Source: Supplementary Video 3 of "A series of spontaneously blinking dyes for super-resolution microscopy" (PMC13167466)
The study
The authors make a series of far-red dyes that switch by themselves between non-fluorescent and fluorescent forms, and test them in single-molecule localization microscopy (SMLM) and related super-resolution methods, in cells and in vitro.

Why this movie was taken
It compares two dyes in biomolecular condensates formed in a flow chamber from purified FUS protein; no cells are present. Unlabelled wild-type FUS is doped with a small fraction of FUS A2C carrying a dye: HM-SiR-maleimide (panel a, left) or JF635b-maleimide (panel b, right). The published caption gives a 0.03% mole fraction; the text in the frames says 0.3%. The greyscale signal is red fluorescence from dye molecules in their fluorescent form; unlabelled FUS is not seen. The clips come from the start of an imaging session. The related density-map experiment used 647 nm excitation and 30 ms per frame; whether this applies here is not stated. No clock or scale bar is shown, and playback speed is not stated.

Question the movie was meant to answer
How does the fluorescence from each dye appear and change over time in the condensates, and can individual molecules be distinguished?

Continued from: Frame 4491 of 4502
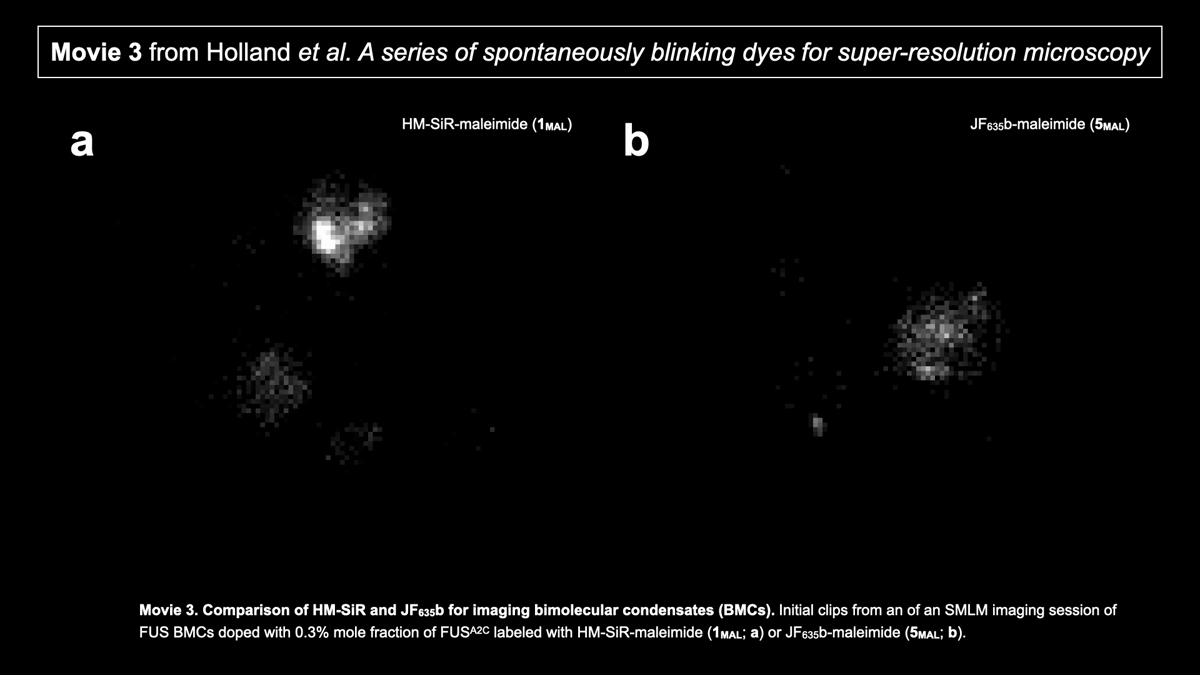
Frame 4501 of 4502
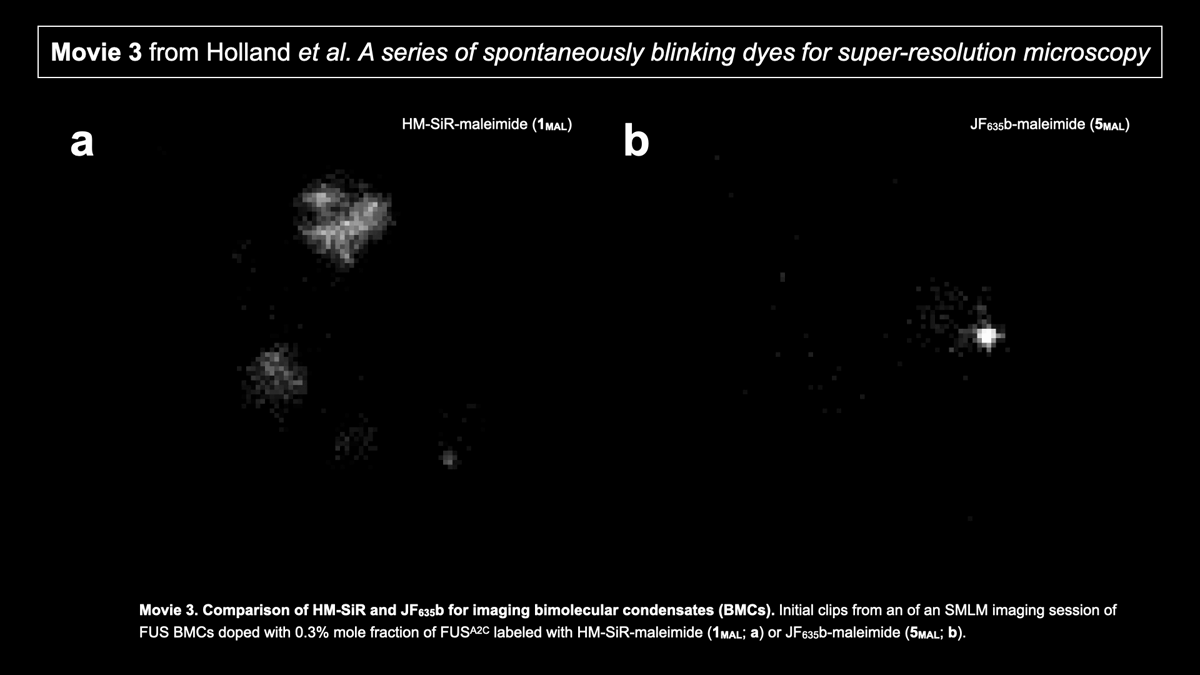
The JF635b-labelled FUS ends with one of its clearest single-molecule candidates: an intense, compact, round spot at the flank of the larger condensate, while the rest fades to faint haze. The broad glow there is gone within eight movie frames of its peak, and was absent about as long before it. Many independent dyes would rarely open and close together, so that glow more likely came from one or a few moving or out-of-focus molecules than from many overlapping emitters. The smaller condensate's spot goes dark too, by closure, bleaching or loss of focus. The closing image appears to be held, so the new spot's persistence says nothing about how long the dye stays open.

In HM-SiR, the top droplet loses its intense low spot but glows in several broad patches around a dark gap, so multiple dyes still emit together. The lower-left droplet keeps its even glow, and the right-hand one gains a compact edge spot. HM-SiR can isolate candidates where few dyes are open, but JF635b does so more often here.

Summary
FUS demixes into dense droplets through many weak contacts. The sparse FUS A2C molecules report through dyes that switch between closed, dark and open, fluorescent forms. No clock is shown, so times are frame numbers.

HM-SiR droplets began saturated by overlapping emitters (frame 1), then thinned into uneven, flickering patches (frame 821). Reversible local recovery points to switching, while the overall loss probably reflects bleaching or more closed dyes. Near frames 1501 and 3001, the large droplets abruptly brightened about two-fold or more and shifted together. Their offsets add up in one direction, restart brightness is lower each time, and the patch sequence never repeats, so these are probably successive clips separated by unshown gaps, not replays. Each clip decayed again towards a fluctuating level (frames 2321 and 4491).

JF635b condensates were much dimmer from the start but also declined, mostly within the first 1,000 frames: background fell about five-fold in the larger and more in the smaller. They then kept giving brief, compact spots over faint haze, with no surge at either cut. A small outlying place also lit up repeatedly. The main droplets kept their arrangement, without visible fusion or dissolution.

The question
The movie answers this partly. HM-SiR starts with dense, overlapping emission (frame 1), fades unevenly, and still gives broad patches at the end (frame 4501). Compact HM-SiR spots do appear, but usually over other emitters (frames 821 and 2991). JF635b shows several overlapping sites in its opening frames, and becomes sparse later. After about frame 400, nearly all its bright spots are gone eight frames on (only about 1 in 25 recurs), while HM-SiR patch patterns still resemble themselves after tens of frames. Clear JF635b examples are near frames 361, 1391 and 4501. Individual FUS molecules are therefore probably distinguishable more often with JF635b. In the study's fixed-nucleus movie (Supplementary Video 1), HM-SiR likewise looks smoother and JF635b more granular. Proof is missing here: the movie gives no photon counts, single-step intensity traces or localization precision. Differences in droplet size, labelling, laser exposure or display scaling could also contribute.

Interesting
1. HM-SiR emission partly recovers across both cuts, but unevenly (compare frames 1491 and 1501, 2991 and 3001). At the first cut the top and lower-left droplets return furthest, the right-hand one least, and a small body beyond it nearly disappears. Dyes may leave long dark states during unshown intervals, or unbleached FUS may exchange in. I am fairly confident of recovery, but not of its cause. Imaging with varied dark gaps, with and without labelled FUS in the dilute phase, would separate these.

2. HM-SiR patches last far longer than JF635b spots (frames 1391 to 1491, 2321 to 2991). HM-SiR could stay open longer, or several dyes in slowly moving FUS could keep relighting one region; confidence in the difference is high, in the cause low. Both dyes in matched droplets at lower labelling, with single-spot on-times, would test it.

3. JF635b gives round spots, stretched spots and diffuse glow (frames 2891 to 2991, 4491 and 4501). The stretched ones lie almost only along two perpendicular directions, as in astigmatic imaging that encodes depth, so they are probably FUS at different heights rather than moving FUS. The glow could be farther out of focus or fast-moving. Other work finds both confined and freely diffusing FUS in condensates (PMC12047979). Tracking with calibrated depth and stroboscopic exposure could distinguish them.

